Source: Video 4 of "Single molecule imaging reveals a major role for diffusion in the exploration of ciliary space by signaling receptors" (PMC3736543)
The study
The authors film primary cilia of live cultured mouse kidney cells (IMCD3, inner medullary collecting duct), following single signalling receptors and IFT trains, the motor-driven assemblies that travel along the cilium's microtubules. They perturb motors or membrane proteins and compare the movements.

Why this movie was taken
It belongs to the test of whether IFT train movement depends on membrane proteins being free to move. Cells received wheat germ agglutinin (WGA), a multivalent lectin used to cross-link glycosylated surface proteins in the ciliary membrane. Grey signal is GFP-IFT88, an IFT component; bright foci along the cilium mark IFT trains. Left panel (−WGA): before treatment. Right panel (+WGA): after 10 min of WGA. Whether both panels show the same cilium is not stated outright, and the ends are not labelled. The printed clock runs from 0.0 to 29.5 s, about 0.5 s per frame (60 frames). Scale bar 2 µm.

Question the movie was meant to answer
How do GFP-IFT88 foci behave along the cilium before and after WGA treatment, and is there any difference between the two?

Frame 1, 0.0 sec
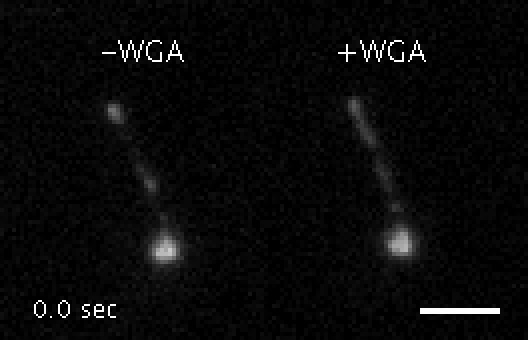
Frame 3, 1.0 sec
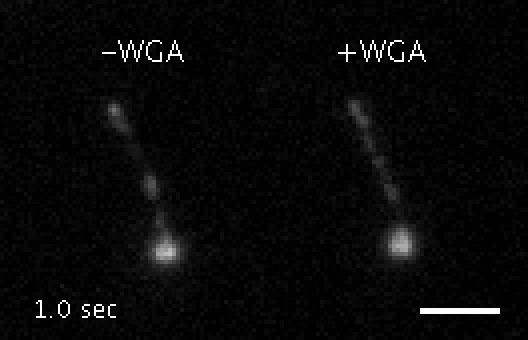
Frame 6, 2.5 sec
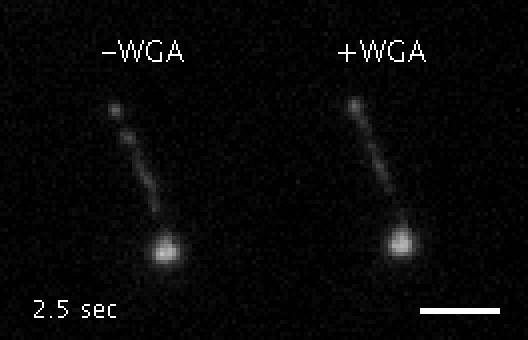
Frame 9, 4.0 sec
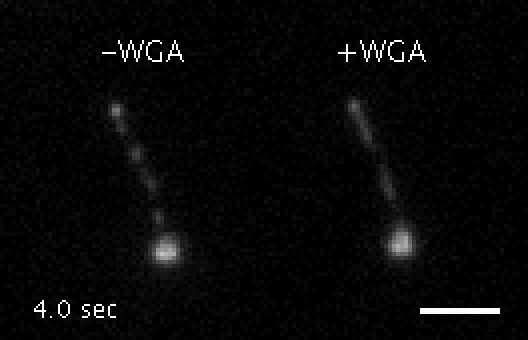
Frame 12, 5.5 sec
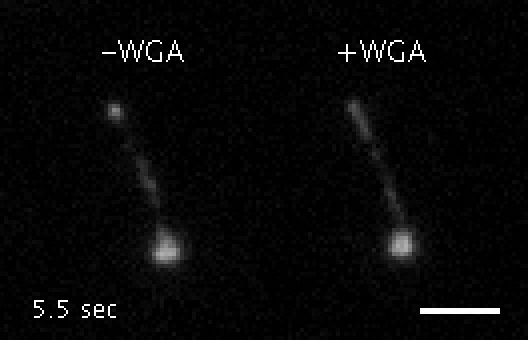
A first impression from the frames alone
A lasting IFT88 focus at one axial site while trains pass through it. Seen: some IFT88 is found near 1.6-1.8 µm from the base for almost the whole movie. It is compact and isolated at 1.0, 14.0-15.0 and 18.5-19.0 s, streaked when other trains overlap it, and still present at 28.0-29.5 s. No comparably lasting site is obvious after WGA. Known: in kidney cell primary cilia, axonemal microtubule doublets do not all run to the tip. Inference: the site could be a doublet end, lattice damage or a bend where trains queue, or a stalled train held by a membrane attachment. Its apparent absence after WGA, if this is the same cilium, does not fit simple locking by a cross-linked membrane protein. Repeated crossings of trains at mid-cilium remain an alternative.

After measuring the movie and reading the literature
A parked IFT88 patch that trains drive past
In one untreated kidney-cell cilium, a small patch of the transport protein IFT88 stays at one place for the whole 30 seconds while moving transport trains pass it with no measurable average delay, a kind of stationary deposit already reported for this protein in these cells.

What cannot be tested comes first: no IFT88 cilium in another movie, no bleaching of the spot, no electron microscopy, and only one before/after pair, not stated to be one cilium. The cause of the spot and any WGA effect are therefore untested.

IFT trains normally run from base to tip and back. In the one untreated cilium of this movie, some IFT88 stays in place. A kymograph along the curved cilium shows a continuous line 1.70 µm from the base. The site is brighter than the ordinary shaft in 60 of 60 frames, and its darkest frame is far above the near-zero gaps that open elsewhere between trains. Shifting blocks of the movie along the shaft never built such a peak in 2000 trials, and simulated crossings alone filled no site in more than 67% of frames. Fluctuations are not raised there, so signal has been added and not magnified. Receptor-labelled cilia in Video 3 have no comparable spot (at most 12% local excess against 77%).

The interpretation fares less well. Trains take no longer to cross the site than equal stretches elsewhere, and a control with injected pauses shows that an average stop of 0.5 s would have been detected. Queueing is thus not supported, though rare single stops could be missed. The cilium bends by about 11 degrees at the site and the signal lies slightly off a smooth axis, which would fit a structural feature or simply an off-centre deposit. The site barely dims while the base pool loses about a fifth of its signal, so molecules there may exchange. The statement that no such site exists after WGA is too strong: the +WGA cilium has a weaker band at 1.47 µm, about 40% of the height, in 97% of frames.

The source paper plots the line without remark: Fig 6B left, apparently this cilium, contains it, but only diagonals are traced. Similar lines appear by eye in other untreated IFT88 kymographs. Both Fig 6 supplements concern SSTR3 only.

The nearest paper already states the finding: IFT88-YFP in IMCD cells 'was also present in stationary aggregates' (PMC5451262). What remains here is detail from one cilium.

My commitment: a real stationary IFT88 deposit, about 85% likely, of a known kind. Stalled train, tagged-protein aggregate, doublet end and membrane tether cannot be told apart. Interest is low.

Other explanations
(1) Crossing trains only: about 2%. Against: 60/60 frames occupied, block null 0 of 2000, simulation maximum 67%.
(2) Optical or display artefact: about 3%. Against: additive not multiplicative, many pixels wide, moves with the cilium, unsaturated; widefield system; 4 SSTR3 cilia, bent ones included, show at most 12% excess, though these are other cells. Blocky resampling, 4 display px per source pixel.
(3) Structural site (doublet end, lattice damage, bend) holding the deposit, a sub-case of the best explanation: about 20%. For: axis angle changes from 28 to 17 degrees across the site, and signal lies up to 2.6 display px (about 65 nm) off a smooth axis. Against: an off-centre deposit would give the same offset; no queueing; the +WGA bend is not at its band. No ultrastructure.
(4) Train tethered by a membrane glycoprotein: about 15%. For: adhesion pauses in Chlamydomonas (PMC3679542). Against: those are transient. The WGA pair does not test it.
(5) WGA weakens or moves the deposit: about 10%; one pair, cilium identity unstated, cannot tell.
(3) and (4) are possible causes of the deposit, so these figures do not add to 100.

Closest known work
Nearest: PMC5451262 (opened by passages; eLife 2017): IFT88-YFP in IMCD cells 'moved in typical anterograde IFT trains but was also present in stationary aggregates resulting in a high background' (Fig 4A,B, figure not seen). Same protein, cells and phenomenon. Left over here: one axial position and the absence of an average pass-by delay in one cilium, which is detail, not a new finding.
PMC3679542 (opened by passages): Chlamydomonas trains pause transiently through membrane glycoprotein adhesion; different organism, brief pauses.
PMC5662288 (opened by passages): Chlamydomonas trains rarely pause mid-flagellum; cites pausing and reversal in C. elegans and mouse olfactory cilia.
PMC4171540 (opened by passages): IMCD-3 IFT kymographs and speeds; no stationary component in the passages found.
PMC3736543 (source, opened): line visible in Fig 6B, not described.

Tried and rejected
Crossings alone (block null and simulation). Multiplicative optical gain. Queueing: no extra lag, with an injected-pause control. Lateral position in dim versus bright frames (inconclusive). Video 1 red-channel profile (failed: mask took in printed labels). Searches for primary-cilium tomography and IFT88 pause tracking returned no direct test.

